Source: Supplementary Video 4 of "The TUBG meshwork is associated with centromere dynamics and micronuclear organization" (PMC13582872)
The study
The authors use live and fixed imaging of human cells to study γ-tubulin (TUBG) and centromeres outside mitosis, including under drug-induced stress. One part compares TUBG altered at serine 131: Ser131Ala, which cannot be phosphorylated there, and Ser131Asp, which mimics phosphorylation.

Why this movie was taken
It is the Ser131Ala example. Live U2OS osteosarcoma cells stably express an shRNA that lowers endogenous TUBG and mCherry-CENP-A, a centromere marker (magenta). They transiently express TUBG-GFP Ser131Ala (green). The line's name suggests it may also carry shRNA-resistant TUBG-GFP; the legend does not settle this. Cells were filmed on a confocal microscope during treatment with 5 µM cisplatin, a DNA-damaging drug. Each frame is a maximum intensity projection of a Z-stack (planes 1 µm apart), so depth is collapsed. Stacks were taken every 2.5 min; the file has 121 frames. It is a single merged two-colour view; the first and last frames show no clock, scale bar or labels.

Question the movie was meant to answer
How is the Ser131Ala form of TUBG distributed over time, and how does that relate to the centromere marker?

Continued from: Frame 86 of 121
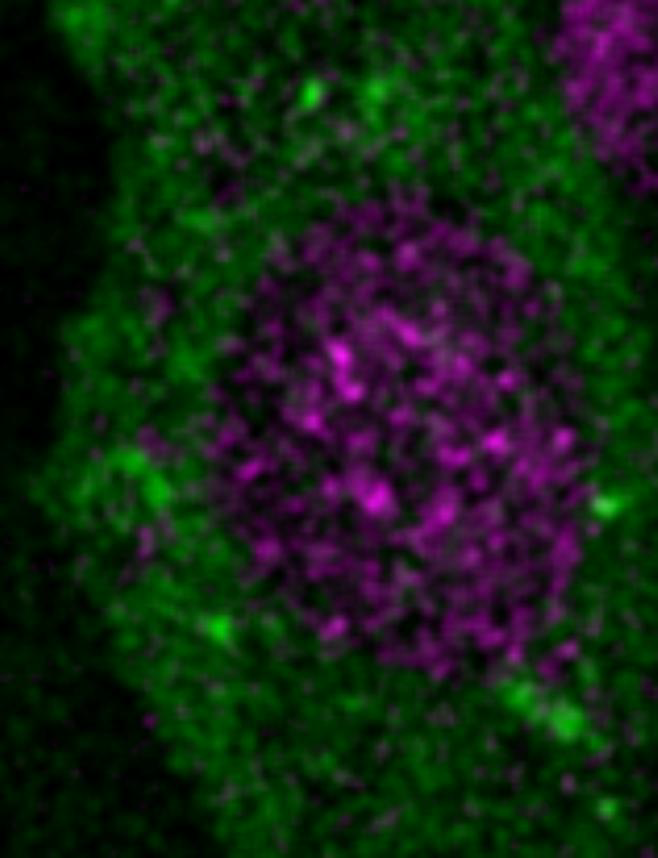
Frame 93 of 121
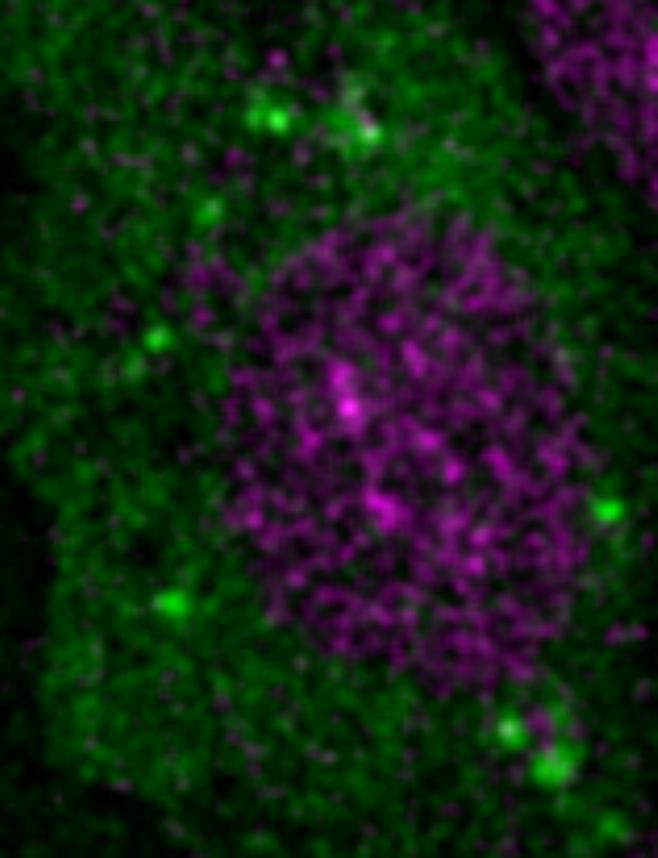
The cell reverses its retraction and spreads back over the free side, mainly in the second half of these 17.5 minutes; renewed protrusion and adhesion probably drive this. In the last step both nuclei shift toward that side too, so part of that final advance is stage drift. The curved TUBG chain there condenses into paired puncta within about 5 minutes, then fades. It was therefore a temporary grouping, not a stable filament. A compact punctum appears farther up that flank near the end.

The cluster nearer the nucleus moves outward and then returns; its final outward jump is partly drift. Opposing kinesin and dynein activity, or cytoplasmic flow, fits this better than steady inward transport. Two groups above the nucleus largely persist and brighten late.

The probable centrosome and companion keep roughly their spacing, so they do not merge. CENP-A signal repeatedly lies beside or between them, outside the nuclear outline, so it need not mark a centromere. The rim focus stays just outside the nucleus, but its CENP-A overlap is lost within the first step, further weakening a stable link. The persistent inner CENP-A pair gains no clear TUBG, and the cell remains in interphase.

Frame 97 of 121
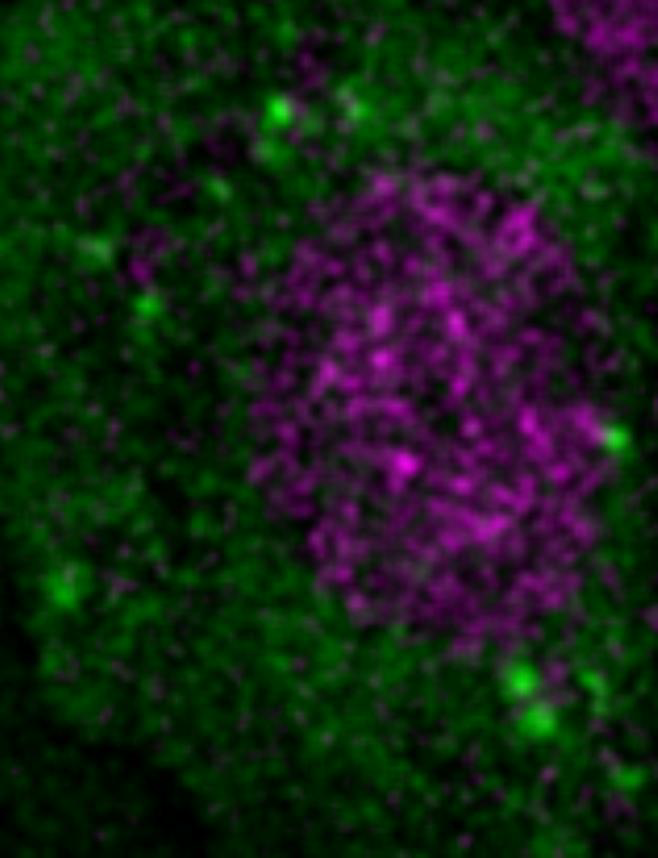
Ser131Ala TUBG's focus on the opposite nuclear rim remains mobile. Measured against the inner CENP-A foci, it first slips slightly toward the probable centrosome, then moves back along the rim by about a tenth of the nucleus's length, mostly in the last 2.5 minutes. It stretches beforehand, with a faint lobe pointing the way it then goes, as pulling along a microtubule might produce. It ends against a CENP-A patch that was already near the rim in the previous frame, so it may have moved alongside a peripheral centromere rather than carrying one with it.

The inner CENP-A pair and a third spot largely keep their arrangement without clear TUBG. Both nuclei shift together, partly drift.

The probable centrosome and companion narrow their gap by about a quarter in the last step, but remain separate. A cluster on the free flank moves outward for 7.5 minutes, consistent with kinesin transport or flow; the broader one seen last may be different. The cell fills the free-side notch while its lower corner retracts, still in interphase.

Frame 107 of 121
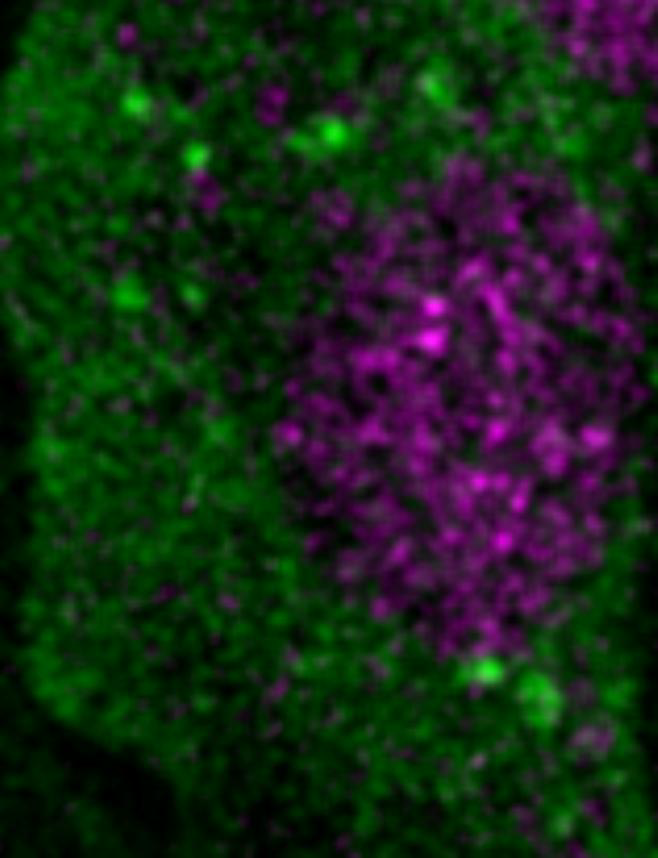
The cell carries its nucleus away from the free side over these 25 minutes, while the Ser131Ala TUBG foci beneath it lag behind. The inner CENP-A pair shifts without turning, and the neighbouring nucleus does not match the overall displacement, so this looks like nuclear translocation more than rotation, although both nuclei drift together in the last step. The free flank draws in, most clearly late, so contraction could push the nucleus.

The probable centrosome and its companion stay close, blurring together around the middle, then nearly double their gap in the last 5 minutes. That argues against a merger; opposing microtubule forces could part them, without implying mitosis.

The rim focus slips farther from the probable centrosome, mainly in the first 5 minutes, losing the CENP-A patch it bordered. Joint movement with a centromere, suggested last time, therefore looks unlikely. At the end only a sliver of the focus remains at the field edge, toward which the nucleus has carried it, so it is leaving view rather than dispersing.

The two groups above the nucleus converge, then separate. Upper-flank puncta sometimes border mCherry patches in the cytoplasm, which are unlikely to be centromeres. The inner CENP-A pair still gains no clear TUBG.

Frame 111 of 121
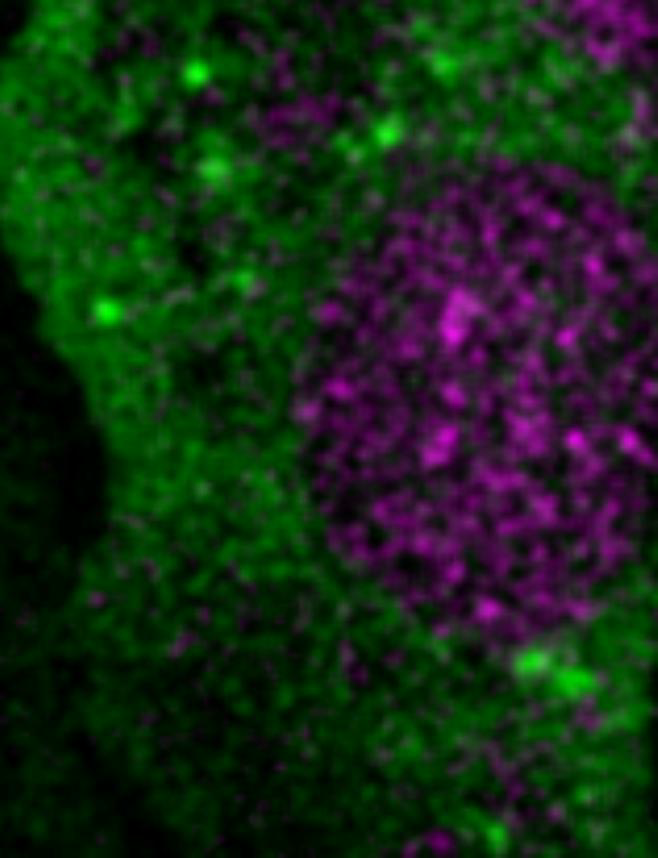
The cell continues drawing in its free flank, which turns from nearly straight to deeply concave over these 10 minutes, while the lower corner thins or retracts. The edge moves several times as far as the nucleus, so contraction or adhesion release must contribute. The upper neighbour's nucleus now shifts the same way, so drift explains some of the nuclear movement this time.

Ser131Ala TUBG's probable centrosome and companion reverse part of their recent separation. Their gap narrows by about a quarter, mainly between the second and third frames, then holds. Both move somewhat farther than the inner CENP-A pair, catching up with the nucleus after their earlier lag, as elastic microtubule coupling could allow.

The paired TUBG cluster above the nucleus persists and also shifts in that direction; mCherry signal overlaps its brighter member once, outside the nuclear outline, so probably not at a centromere. Upper-flank puncta rearrange too quickly to follow reliably. The rim focus does not clearly return, and the inner CENP-A pair still gains no evident TUBG.

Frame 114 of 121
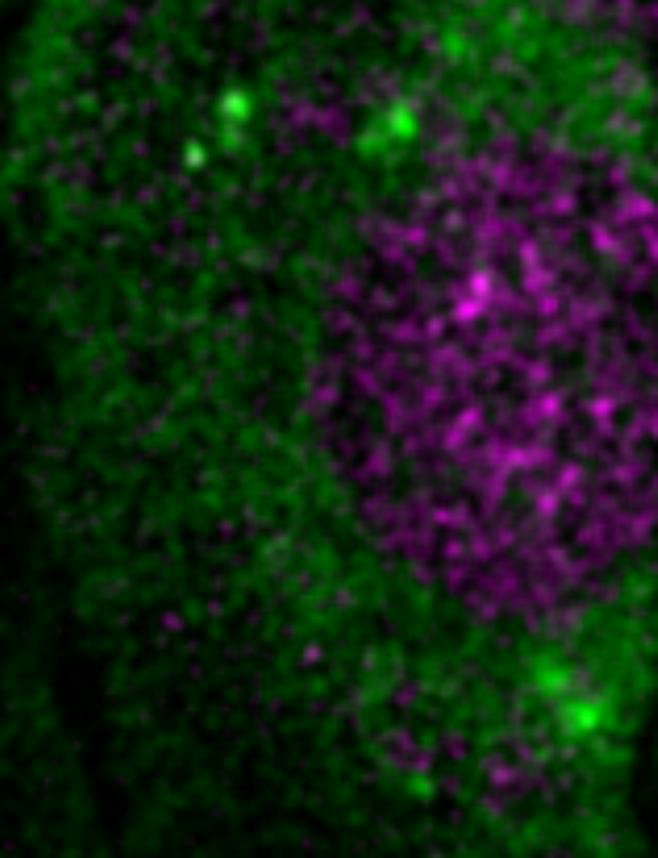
The cell reverses its contraction within 7.5 minutes: the concave free flank first straightens, then bulges outward. The inner CENP-A pair barely moves in the last step, so this is protrusion rather than drift. TUBG signal along the flank weakens, probably because spreading thins the cytoplasm there.

Ser131Ala TUBG meanwhile gathers as a diffuse pool around the probable centrosome and its companion, becoming about 40% brighter than cytoplasm elsewhere beside the nucleus. The two foci do not consistently brighten with it. This could be γ-tubulin recruited near a centrosome, or cytoplasm thickening there as the cell reshapes.

The foci separate again, widening their gap by about half by the third frame as the companion turns diffuse, then close to about the original spacing on a more tilted axis. Such elastic behaviour fits two bodies on shared microtubules rather than progressive centrosome separation. In the last step both move away from the nuclear margin while the nucleus stays nearly still, so docking is looser than the earlier notes suggested.

The TUBG pair above the nucleus persists, while puncta nearer the free edge are lost. An extranuclear mCherry patch remains between the upper TUBG groups, perhaps tagged protein in lysosomes. The inner CENP-A pair resolves into two spots, still without clear TUBG; the cell remains in interphase.

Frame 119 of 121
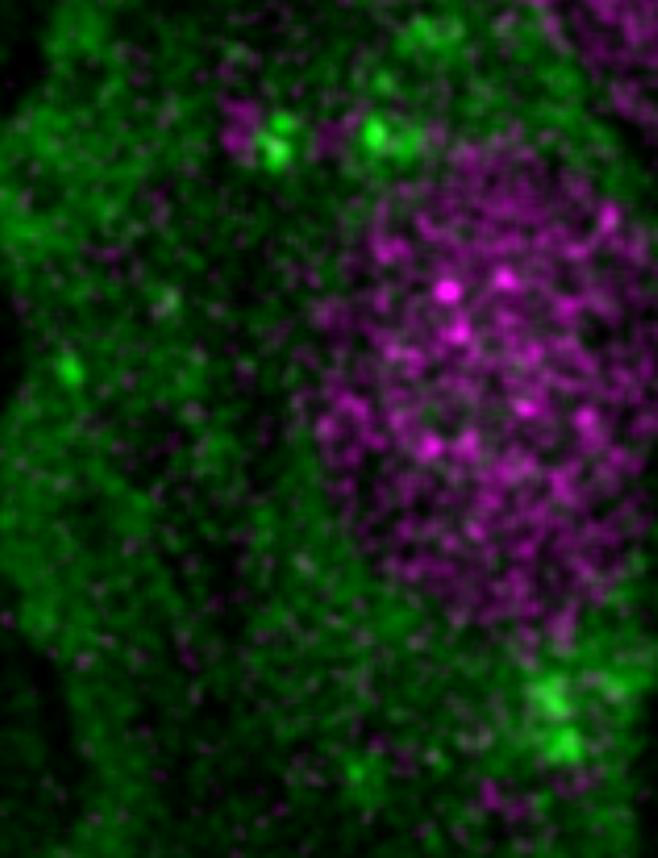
Ser131Ala TUBG's two groups above the nucleus draw together over these 12.5 minutes, closing their gap by about 40%. The outer group does most of the moving, chiefly in the middle 5 minutes, and then halts. It travels toward the nucleus while the nucleus does not shift to meet it, so dynein transport or local cytoplasmic flow fits better than drift. The groups do not merge. Extranuclear mCherry patches lie between them and, at the end, against the outer group, but these are unlikely to be centromeres.

The probable centrosome and its companion waver around their starting spacing, with no further separation, though their axis turns in the last step. The inner CENP-A pair and a third spot hold a triangular arrangement through most of the interval, supporting real centromeres, still without clear TUBG.

The free flank spreads unevenly, leaving a small notch. Late on, both nuclei shift toward that side, so part of the apparent advance is probably drift. The cell remains in interphase.

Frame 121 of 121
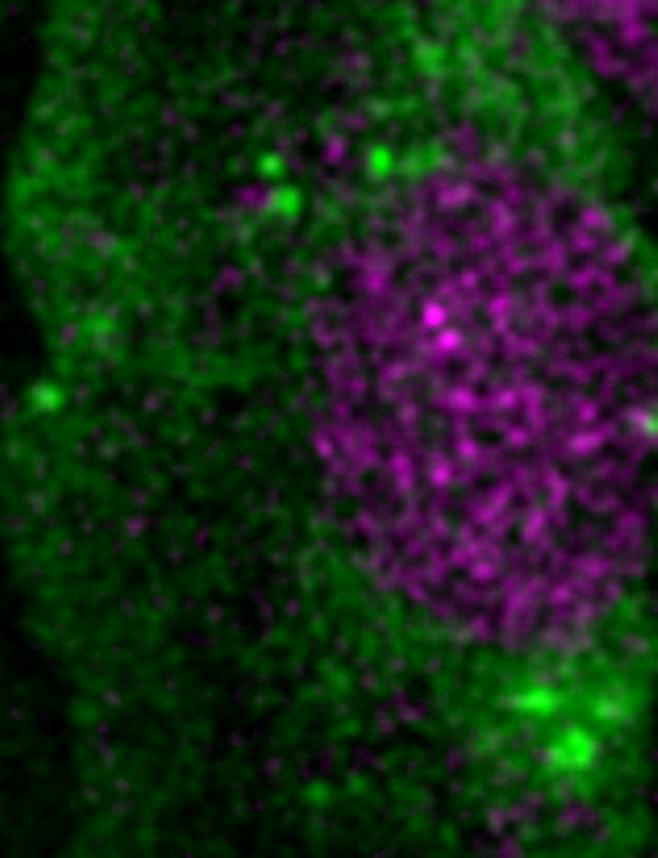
Ser131Ala TUBG brightens as a diffuse pool around the probable centrosome and its companion in the final step, by about a third, until it is roughly twice as bright as cytoplasm elsewhere beside the nucleus. Local recruitment or thicker cytoplasm could explain this; the two foci brighten less, and no mitotic change accompanies it. The pair parts slightly, within its usual wavering, and the third punctum beside it recurs.

The two groups above the nucleus and the inner CENP-A pair shift the same way in the final step, so that displacement is probably mostly drift or whole-nucleus movement. The groups' approach remains halted, although the outer one opens into two compact puncta.

A TUBG focus shows again at the nuclear rim on the field edge, as expected if the rim focus had only left view. It lies nearer the probable centrosome in the last frame, but the edge cuts it, so this may not be one focus moving. CENP-A signal adjoins and partly overlaps it at the end, too briefly to show contact.

The CENP-A pair draws closer and its third partner fades, perhaps through nuclear tilt, still without clear TUBG. After five hours in cisplatin the cell remains in interphase, with mutant TUBG mainly cytoplasmic and in mobile extranuclear foci, and no stable centromere association demonstrated.

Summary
Γ-Tubulin ring complexes template microtubules and concentrate at centrosomes; CENP-A marks centromeres inside the nucleus. Over five hours in cisplatin, the cell stays in interphase with these systems largely apart. Ser131Ala TUBG remains mainly cytoplasmic, stays weak over the nucleus without building up, and keeps a probable centrosome near the nuclear margin. A companion focus starts well separated, draws closer at about 25–30 min, is left behind at 62–70 min, approaches again at about 112–122 min, and lies close by 240 min. The pair separates and closes repeatedly without a lasting merger, probably under microtubule-based forces. From about 275 min a diffuse TUBG pool gathers around it.

Another TUBG focus, at the opposite nuclear rim, can be followed in every frame from about 32 to 262 min, travels along the envelope at about 157–167 min, and then leaves the field; a focus shows at the same rim at the end. Smaller clusters move, regroup and fade in the cytoplasm. The cell alternately spreads and contracts. Its nucleus shifts away from the free flank at about 240–265 min, beyond what drift explains. Nothing ties these changes specifically to cisplatin.

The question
The movie answers partly. Ser131Ala TUBG's distribution is fairly clear: mainly cytoplasmic, with a persistent juxtanuclear pair, a long-lived rim focus and changing clusters (frames 1, 37, 73, 97, 121). The brighter inner CENP-A foci, probably centromeres, show essentially no more TUBG than random sites in the nucleus; the close pair in frame 121 shows this best. At the rim, the signals overlap or adjoin most consistently in frames 51–57, become bordering by frame 64 and separate by frame 80; contact recurs briefly in frames 97 and 121. I see no stable association, but projection, noise and grainy CENP-A signal cannot exclude weak or transient contact. In the study's Ser131Asp movie, one cell in the same drug forms long TUBG strands and many bright foci; here only a faint brief streak appears (frame 83). That contrast between two single cells is suggestive, but cannot show what Ser131 or cisplatin does.

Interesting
1. The rim TUBG focus lasts for hours and moves along the nuclear edge relative to the inner CENP-A foci (frames 64–68, 95–99). It could be a microtubule-organizing assembly on the outer envelope. Persistence and movement: fairly sure; location and function: unsure. Test with lamin and pericentrin labelling, thin optical sections, microtubule regrowth, and dynein or LINC disruption.

2. The probable centrosome and companion approach and part without lasting fusion (frames 26–29, 46–50, 97–114), and late on sit in a diffuse TUBG pool about 40% to 100% brighter than nearby perinuclear cytoplasm (frames 112–121). They could be two centrosomes, loosely linked centrioles, or a centrosome plus an aggregate; the pool could be recruited γ-tubulin or thicker cytoplasm. Behaviour: fairly sure; identity and cause: low confidence. In the study's movie of unmutated TUBG, two numbered centrosomal foci stay nearly touching. Test with centrin, pericentrin and a volume marker, comparing wild-type, Ser131Ala and Ser131Asp TUBG with and without cisplatin.

3. Compact TUBG clusters at least double per frame between the first and last 50 minutes when counted by brightness, and rise about 1.7-fold relative to local background; some lie beside extranuclear mCherry patches (frames 73, 97, 121). More cytoplasm also comes into view, which explains part of it. They could be nucleating clusters, overexpression aggregates or material near lysosomes. Increase: moderately sure; meaning: low confidence. Test by counting clusters against expression level in untreated controls, with GCP2, EB1 and LAMP1 labelling.

